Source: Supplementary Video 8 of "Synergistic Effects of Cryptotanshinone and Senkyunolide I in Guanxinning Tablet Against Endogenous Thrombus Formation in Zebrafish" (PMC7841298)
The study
The authors use living zebrafish embryos to test how Guanxinning Tablet (a two-herb medicine), its herbs and single compounds act in a thrombosis model. Phenylhydrazine (PHZ), a chemical oxidant, is used as the thrombosis inducer.

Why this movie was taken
It is one of a set of platelet films comparing untreated, PHZ only, PHZ with aspirin, and PHZ with the tablet. This one is the aspirin condition, used as the reference drug. A Tg(CD41:eGFP) embryo, in which platelets are labelled green, was kept in PTU to limit pigment, given aspirin (30 µg/ml) from 60 hours post fertilization for 24 h, washed, then given 0.75 µM PHZ for 12 h. It was anaesthetised in tricaine and filmed on an inverted fluorescence microscope. Single panel, green channel; 50 frames, stated speed 50 frames/s, so about 1 s. No scale bar or clock.

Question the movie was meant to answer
Which labelled cells move and which stay still, where, and how many pass a given point in the vessel?

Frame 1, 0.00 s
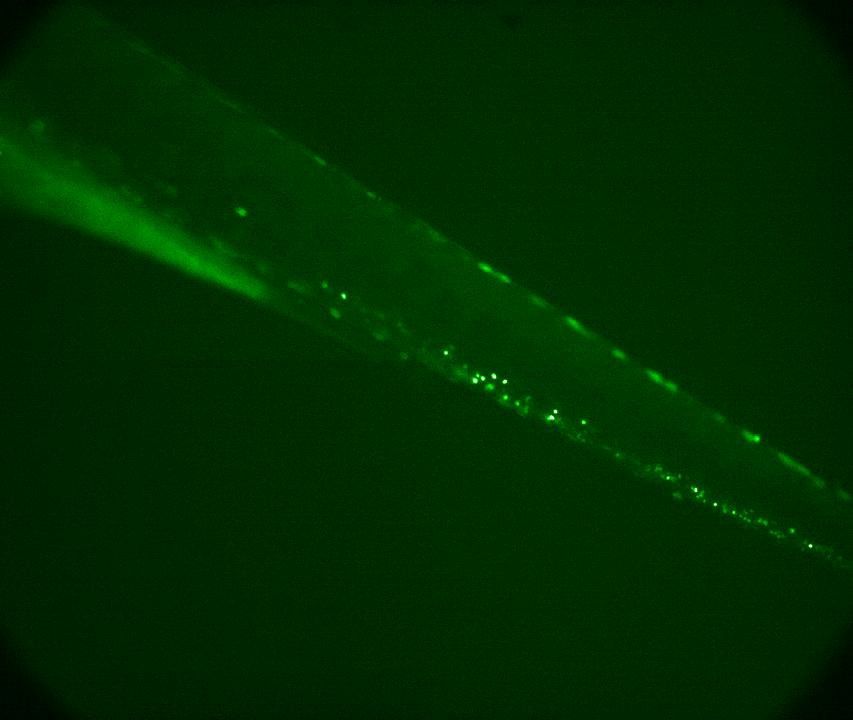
This is the trunk and tail of a live zebrafish about four days old, with thrombocytes, the nucleated fish equivalent of platelets, reported by CD41:eGFP. The heart pumps blood tailward through the dorsal aorta, and the caudal vein returns it toward the head. Between these vessels and around the vein lies the caudal haematopoietic tissue, where blood stem and progenitor cells lodge. In other work on this line, thrombocytes are bright and progenitors dim, so a stationary labelled cell is not automatically part of a clot.

PHZ oxidises haemoglobin and damages red cells, which can promote clotting. Aspirin blocks cyclooxygenase and thus thromboxane, a signal that recruits further platelets. The movie asks whether labelled cells still circulate after both treatments.

At this instant, many small bright cells, probably thrombocytes, lie along the ventral tail behind the tapering yolk extension, whose diffuse glow is probably autofluorescence. Dimmer, larger cells among them could be progenitors or out-of-focus thrombocytes. The elongated spots along the dorsal margin are far from the main axial vessels and are perhaps autofluorescent pigment cells, which PTU does not fully remove. The bright ventral cells sit close together in places, but one frame cannot separate flowing, resident and clotted cells.

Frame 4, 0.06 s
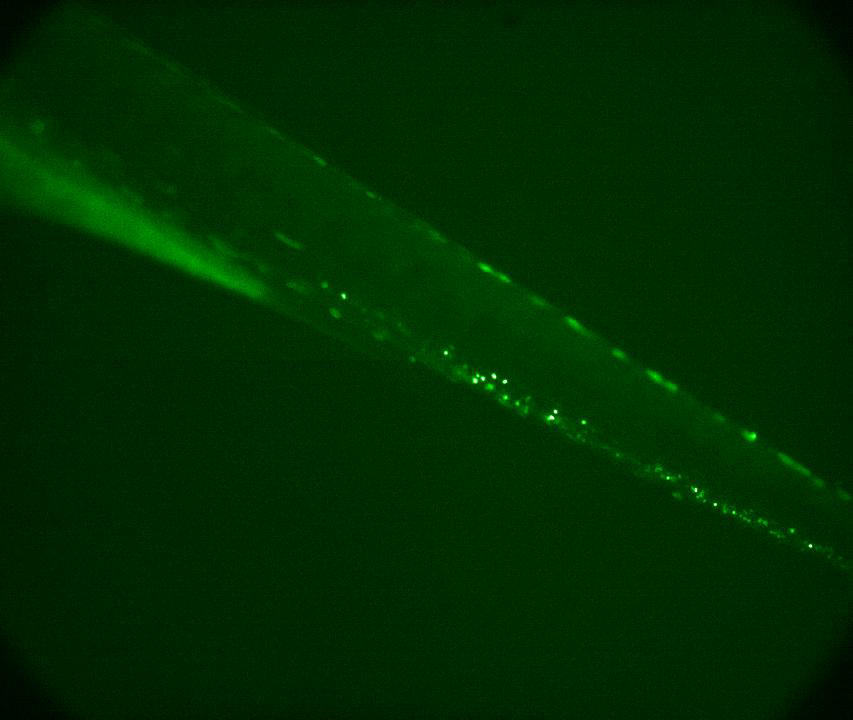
The heart is still driving blood down the aorta: one labelled cell dorsal to the haematopoietic tissue, probably a thrombocyte in the dorsal aorta, travels tailward. It advances further with each successive frame and stretches from a round spot into a streak, because it moves during the exposure. This acceleration probably marks the start of a systolic push, so the aorta is open along this stretch despite PHZ.

A second, dimmer cell at the ventral margin, between the yolk extension tip and the dense ventral cluster, also drifts tailward, far more slowly and in shortening steps as the aortic cell speeds up. That is opposite to the usual headward venous return; it may be in a side channel of the venous plexus or in brief backflow.

The other ventral cells hold their positions. Many are probably lodged in the haematopoietic tissue or adherent to vessel walls, but 0.06 s could also miss slow or paused venous flow. Their stillness alone does not show clotting, nor do the two moving cells show that aspirin caused the flow.

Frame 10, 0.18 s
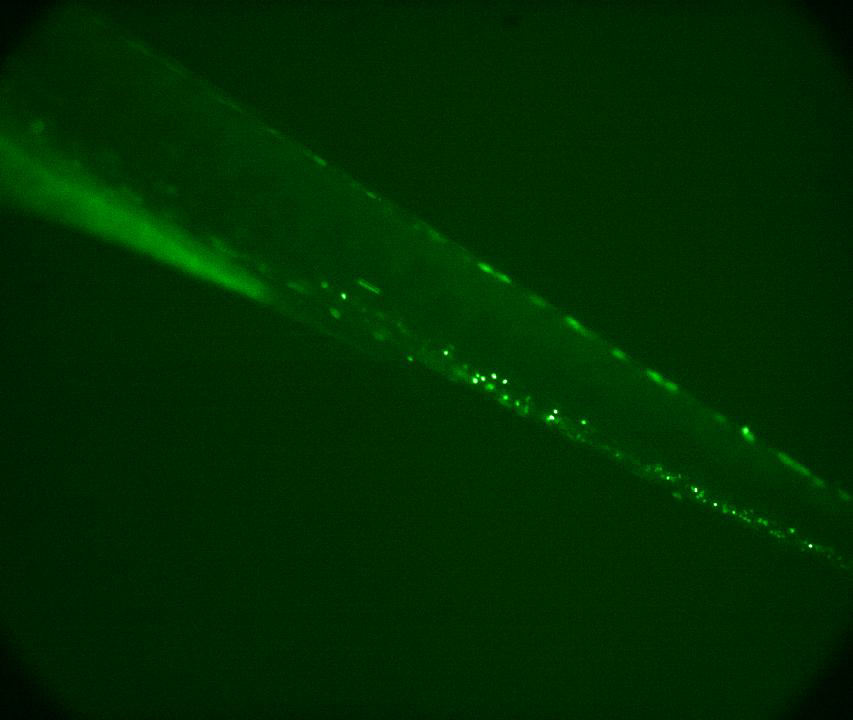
The heart's pumping rhythm now shows in one aortic thrombocyte, whose tailward run slows almost to a stop by 0.14 s and then picks up again, its image shrinking from streak to spot and lengthening back. It probably coasts through diastole before the next systole pushes it on, which supports the earlier reading and shows that its pause was not adhesion. Its two accelerations are about 0.12 s apart, or some 500 beats per minute. Anaesthetised embryos of two to four days beat at about 130 to 135 per minute in other work (PMC13498993), so the nominal clock probably runs three to four times too fast.

The slow cell at the ventral margin halts, then edges headward in the last frames, so it probably rocks with the pulse in a weakly perfused side channel.

One correction: not every dorsal spot is a pigment cell, because a bright cell there creeps headward past a fixed spot, probably a thrombocyte in the dorsal longitudinal anastomotic vessel.

The ventral clusters stay put through this whole beat, so they are probably lodged or adherent; whether any are clotted remains open.

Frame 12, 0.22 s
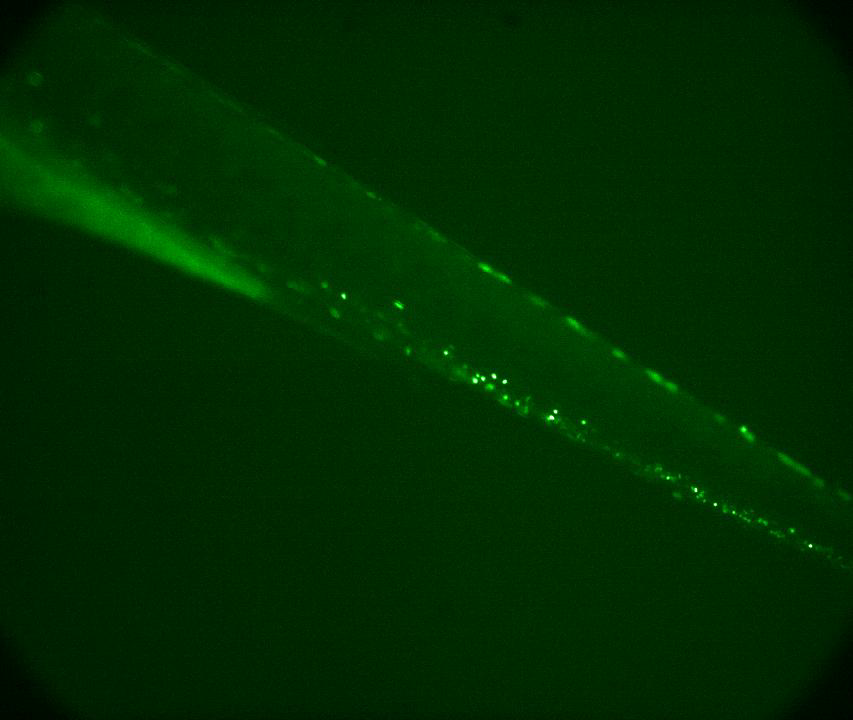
The systolic push is fading along the aorta. The thrombocyte already followed there is still moving tailward, but its advance roughly halves between steps and its streak shrinks almost to a spot. Upstream, two dim, round labelled cells become visible above the yolk extension at 0.20 s, in line with the aorta, and step tailward together about as far as the leading cell. They are probably out-of-focus aortic thrombocytes, smeared too thinly to detect at systolic speed. Their shared slowing points to a falling pressure wave rather than adhesion, and it means fast cells may be missed in counts at peak flow. This slowdown comes about 0.12 s after the matching phase of the last beat, so the rapid apparent rhythm repeats and the nominal clock remains in doubt.

The ventral-margin cell now moves mainly dorsally, into the haematopoietic tissue, and gains speed. That weakens my rocking interpretation: it is probably turning into a plexus channel that drains toward the caudal vein. The bright ventral clusters remain in place.

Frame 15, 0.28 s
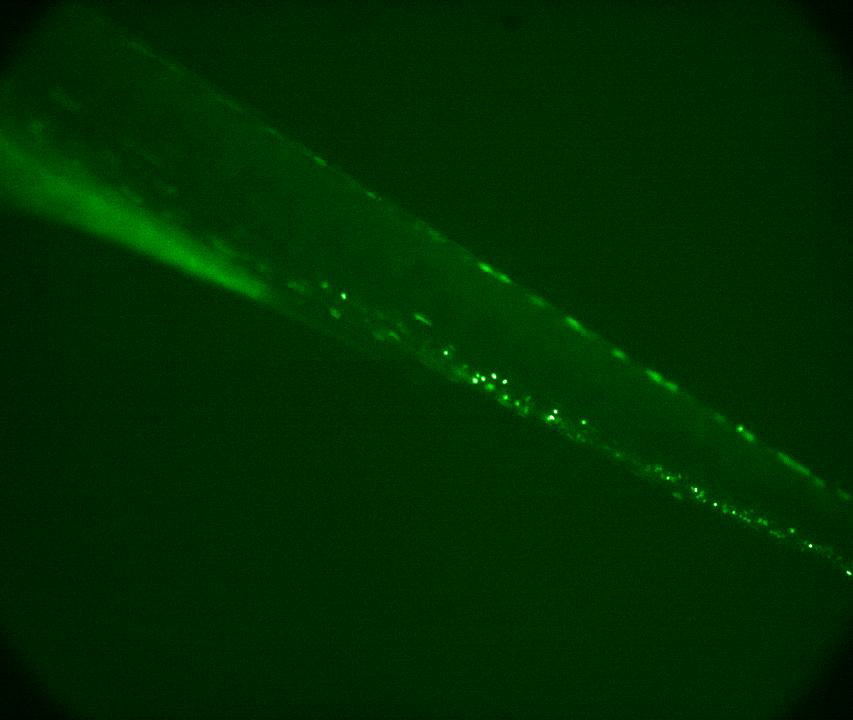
The heart begins another systolic push, felt along the whole visible aorta. The followed thrombocyte creeps tailward as a compact spot until 0.26 s, then jumps ahead as a streak; the two dim upstream cells do the same, smearing out at 0.28 s. Their shared acceleration supports the view that they are aortic cells pausing in diastole. This upstroke comes about 0.12 s after the last, so the beat is regular at some 500 per minute by the nominal clock, still three to four times faster than expected.

The former ventral-margin cell moves dorsally, then curves headward and elongates in the final step, supporting a plexus channel draining toward the caudal vein. It speeds up with the aortic cells, so the arterial pulse probably reaches this venous bed.

Near the tail tip, a bright cell enters the ventral side at 0.26 s and barely shifts headward, possibly returning blood. The dorsal cell keeps creeping headward, while the ventral clusters stay fixed through another pulse, consistent with lodging or adhesion.

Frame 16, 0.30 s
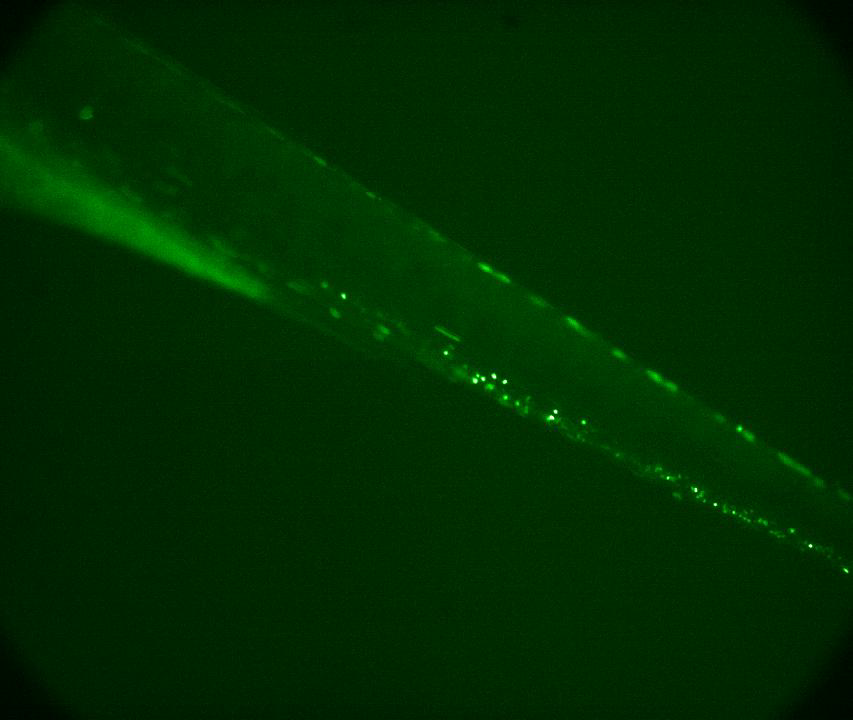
The systolic push is still strengthening. The followed aortic thrombocyte is now drawn into a streak well over half again as long as in the previous frame, beginning a short way beyond where the last one ended. Streak length is therefore a fair readout of blood speed here. The rear of the two dim upstream cells also smears tailward above the yolk extension, so flow rises along the aorta and nothing visible blocks it.

The leading dim upstream cell behaves differently. It makes a long tailward step like the others, yet ends as a compact, sharper spot while its neighbours are streaking. It has probably been carried out of the main stream, to the wall or the mouth of a side branch, where flow is slower and the depth of focus differs.

The plexus cell moves headward and slightly dorsally until it overlaps a dimmer stationary cell. Their contact could be passing, adhesion or mere superposition. Near the tail tip, the incoming cell edges headward again, favouring venous return. The ventral clusters still hold.

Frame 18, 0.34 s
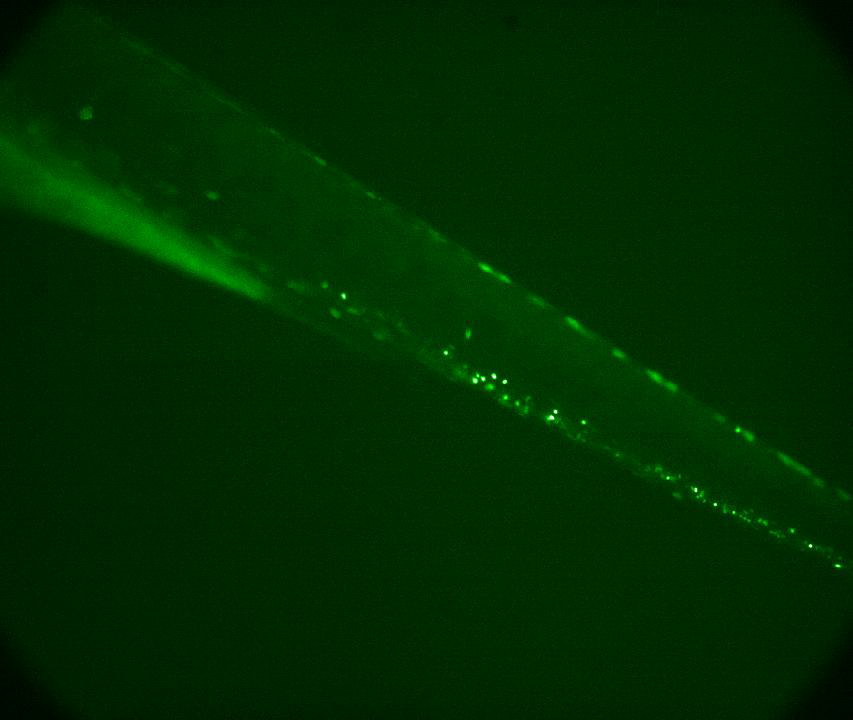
The followed aortic thrombocyte probably leaves the aorta for an intersegmental artery, one of the branches that carry blood dorsally between the muscle segments. It first compacts to a spot just beyond the end of its last streak, then moves dorsally and lengthens along that new direction. From here its speed no longer reports aortic flow alone. A focal eddy at the vessel wall is less likely but possible.

The systolic push is also fading: a dim cell above the yolk extension becomes rounder, and its tailward steps shorten. The plexus cell separates from its stationary neighbour and continues headward, slightly faster, so their overlap was passing rather than lasting adhesion. Its continued speed as the aortic cell slows probably reflects a delayed, damped pulse in the veins.

The round cell farther toward the head now holds still, suggesting a pause or adhesion. The tail-tip cell continues headward, while the ventral clusters remain fixed.

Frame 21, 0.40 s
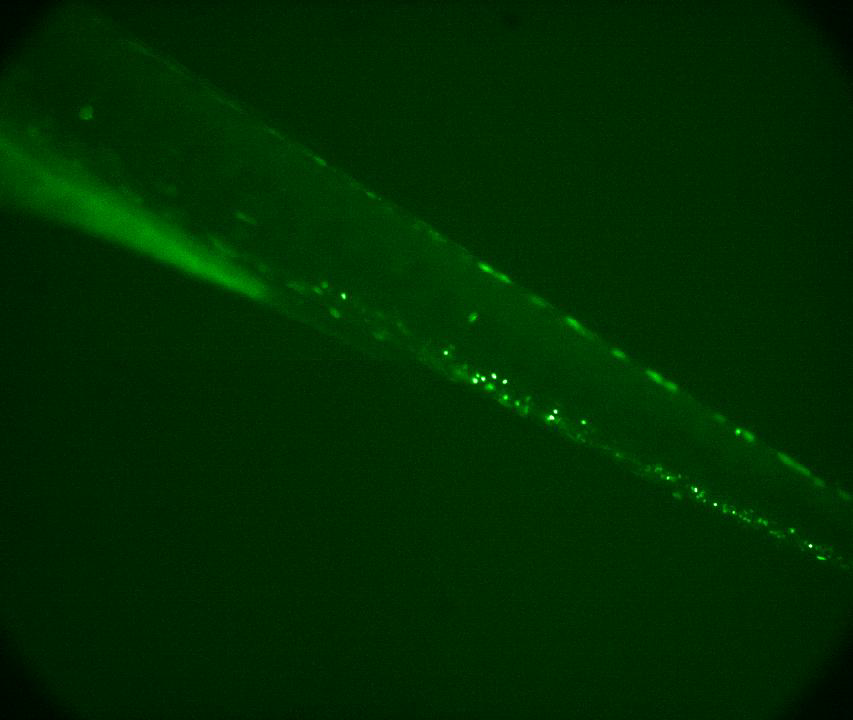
The aorta passes through diastole into a new systolic push, while the followed thrombocyte continues up its side branch. This cell moves steadily dorsally into the muscle region with no return, which favours an intersegmental artery over a wall eddy. Its steps shorten after the first, and it lengthens only slightly at 0.40 s, probably because this narrow vessel damps the pulse.

The dim aortic cell above the yolk extension advances slowly until 0.38 s, then jumps tailward as a streak. This upstroke again follows the last by about 0.12 s, so the rhythm looks regular and the nominal clock still looks too fast.

The plexus cell travels headward between stationary neighbours without lodging, but slows as the aorta speeds up, fitting a delayed venous pulse. Near the tail tip, the returning cell instead accelerates headward past fixed cells, so venous flow continues beside them and they do not fully block it. The ventral clusters and the round cell farther toward the head stay still.

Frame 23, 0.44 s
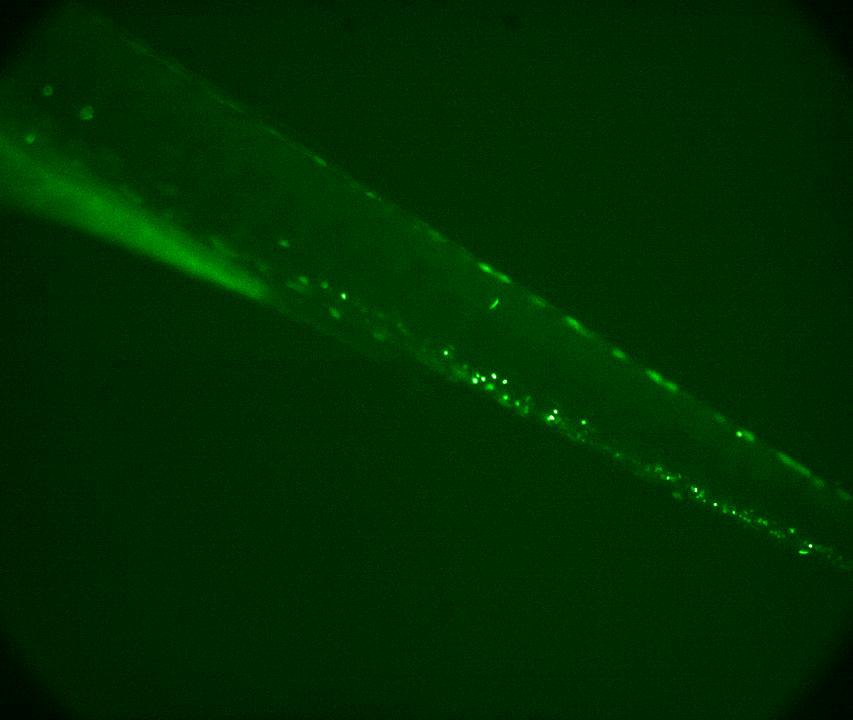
The systolic push is already fading along the aorta. The dim thrombocyte above the yolk extension makes one long tailward step, then one about half as long, and shrinks from a streak to a spot. The cell in the intersegmental artery instead speeds up slightly as it climbs dorsally, its image stretching and turning along its path. It probably follows a bend in the vessel, and its later peak suggests that the pulse reaches this side branch after a short delay.

Venous return continues. The plexus cell passes headward and slightly dorsally beyond its stationary neighbours, and the tail-tip cell slips headward beneath a bright fixed cell at a nearly even pace, consistent with a damped pulse.

Farther toward the head, another labelled cell arrives with the push as a faint smear on the aortic line and then almost stops as a round spot, much as the earlier round cell did. It too may have reached the wall or a branch opening. Beside the yolk extension, a dim round cell becomes sharp as it drifts ventrally. The dorsal cell no longer creeps headward but drifts ventrally and slightly tailward at a similar slow pace. The ventral clusters remain fixed.

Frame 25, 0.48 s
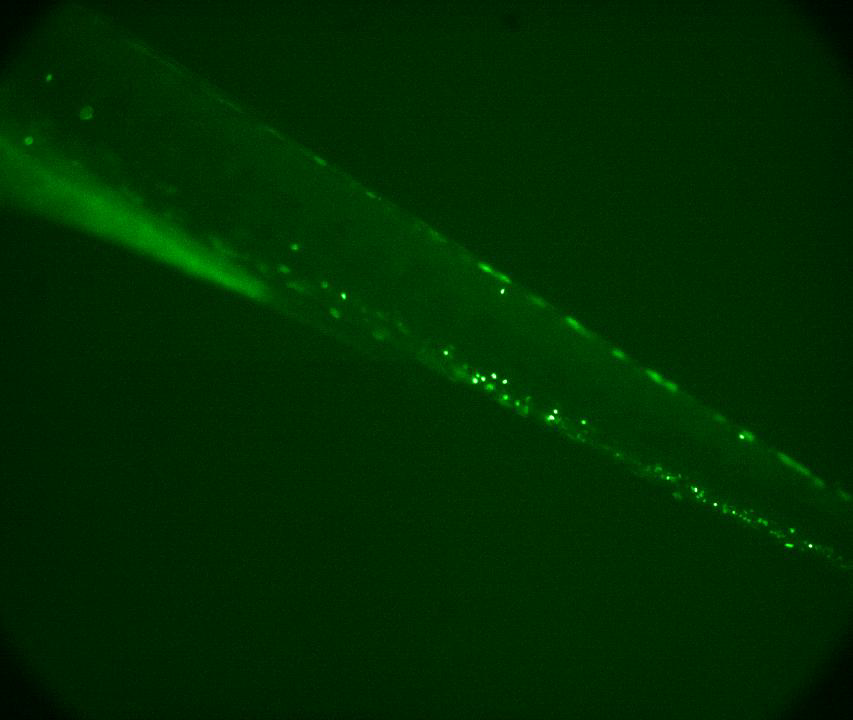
The aorta settles into diastole: the dim thrombocyte above the yolk extension stays round and its tailward steps keep shortening. The cell in the intersegmental artery also slows and compacts, so the pulse that sped it up has now passed through this branch. It nears the dorsal margin and should soon reach the dorsal longitudinal vessel.

The formerly creeping dorsal cell continues to curl back, tailward and ventrally, somewhat faster than it had crept headward. It may be turning into the upper end of an intersegmental vein; a reversal of flow within the longitudinal vessel is also possible. Either way it is not firmly adherent.

Venous return stays steady, probably because the pulse is damped there. The plexus cell passes the tip of the yolk extension at an almost even pace, and the tail-tip cell slips headward beyond its fixed neighbour.

Farther toward the head, the cell that had just stopped near the aortic line moves dorsally, gains speed and sharpens, probably entering another intersegmental artery; it was not adherent. The cell beside the yolk extension barely drifts, while the earlier round cell and the ventral clusters remain fixed.

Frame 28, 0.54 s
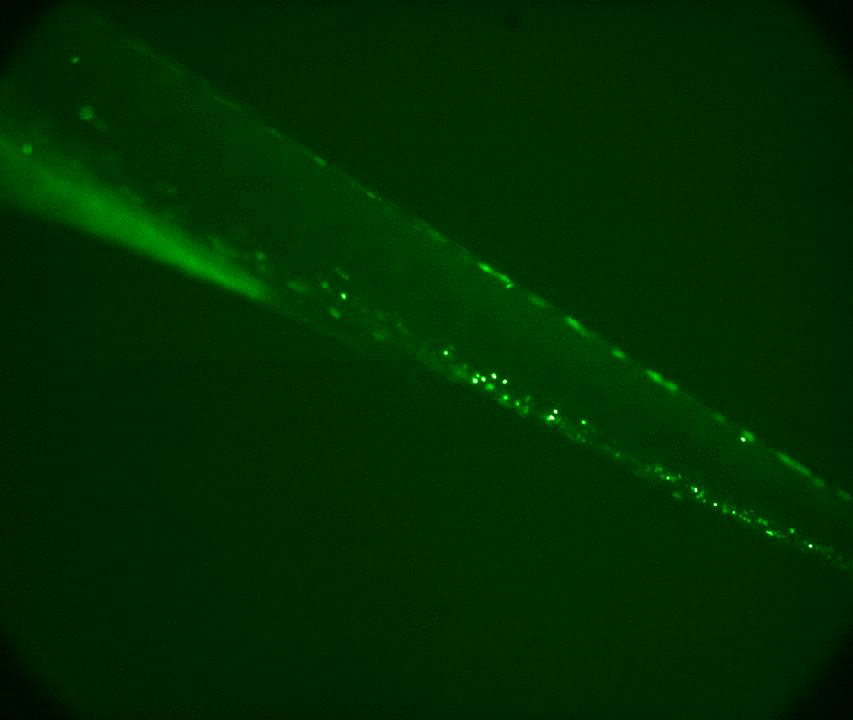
The heart launches another systolic push, and the aorta still carries it freely. The dim aortic thrombocyte, now past the yolk extension tip, barely advances until 0.50 s, then takes two long tailward steps as a streak. This upstroke again comes about 0.12 s after the last, so the rhythm remains regular.

Nearer the head, the cell climbing the probable intersegmental vessel streaks dorsally at 0.52 s and compacts again by 0.54 s, showing a brief pulse there too. The labelled cell beside the yolk extension, which had barely drifted, now moves ventrally with growing steps. It was not firmly adherent and is probably draining toward the vein.

The earlier intersegmental cell creeps to the dorsal margin and elongates slightly tailward, probably entering the dorsal longitudinal vessel. The plexus cell continues headward past another dim stationary cell, and the tail-tip cell also keeps returning. The round cell farther headward and the ventral clusters remain fixed; whether they are resident, adherent or clotted is still unresolved.

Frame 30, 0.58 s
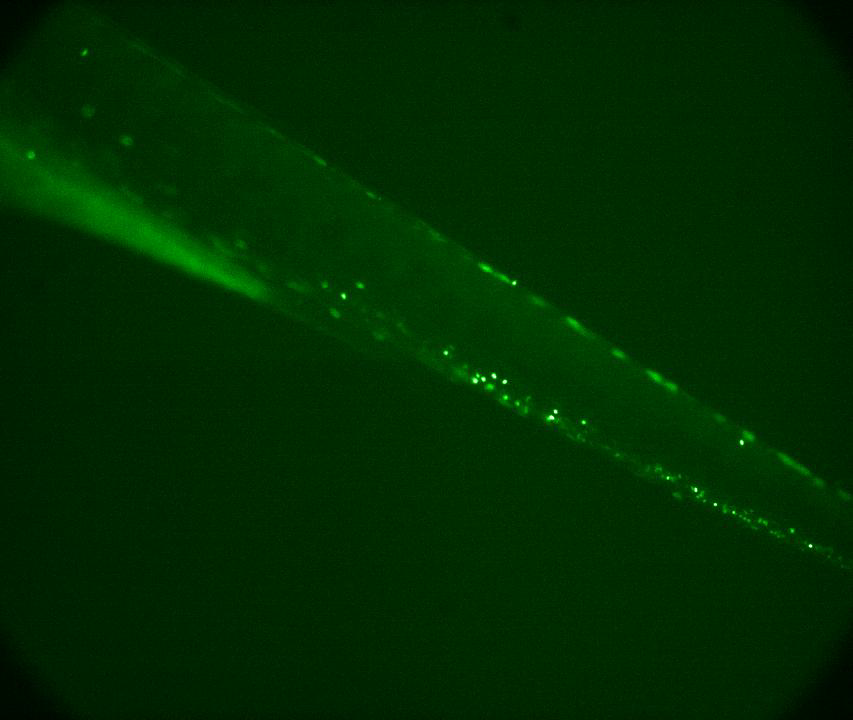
The systolic push is already fading again, and cells along the aorta slow together. The thrombocyte past the yolk extension tip shortens from a streak to a spot as its steps fall by roughly half. Nearer the head, a dim cell emerges beside the fixed round cell and moves tailward in shortening steps, becoming clearer as it slows. The aorta is therefore open past the fixed cell, though depth is unknown and the fixed cell may lie outside that vessel.

The cell in the headward intersegmental vessel keeps climbing as a compact spot, at half its systolic pace or less, so the push has passed through this side branch too. The earlier intersegmental cell reaches the dorsal margin and compacts, probably pausing where it meets the longitudinal vessel. The formerly creeping dorsal cell moves farther ventrally, which favours its turning into an intersegmental vein.

The plexus cell continues headward at an even pace, and the cell beside the yolk extension drifts slowly ventrally. The tail-tip cell becomes hard to separate from fixed neighbours, which is not evidence of adhesion. The ventral clusters stay put.

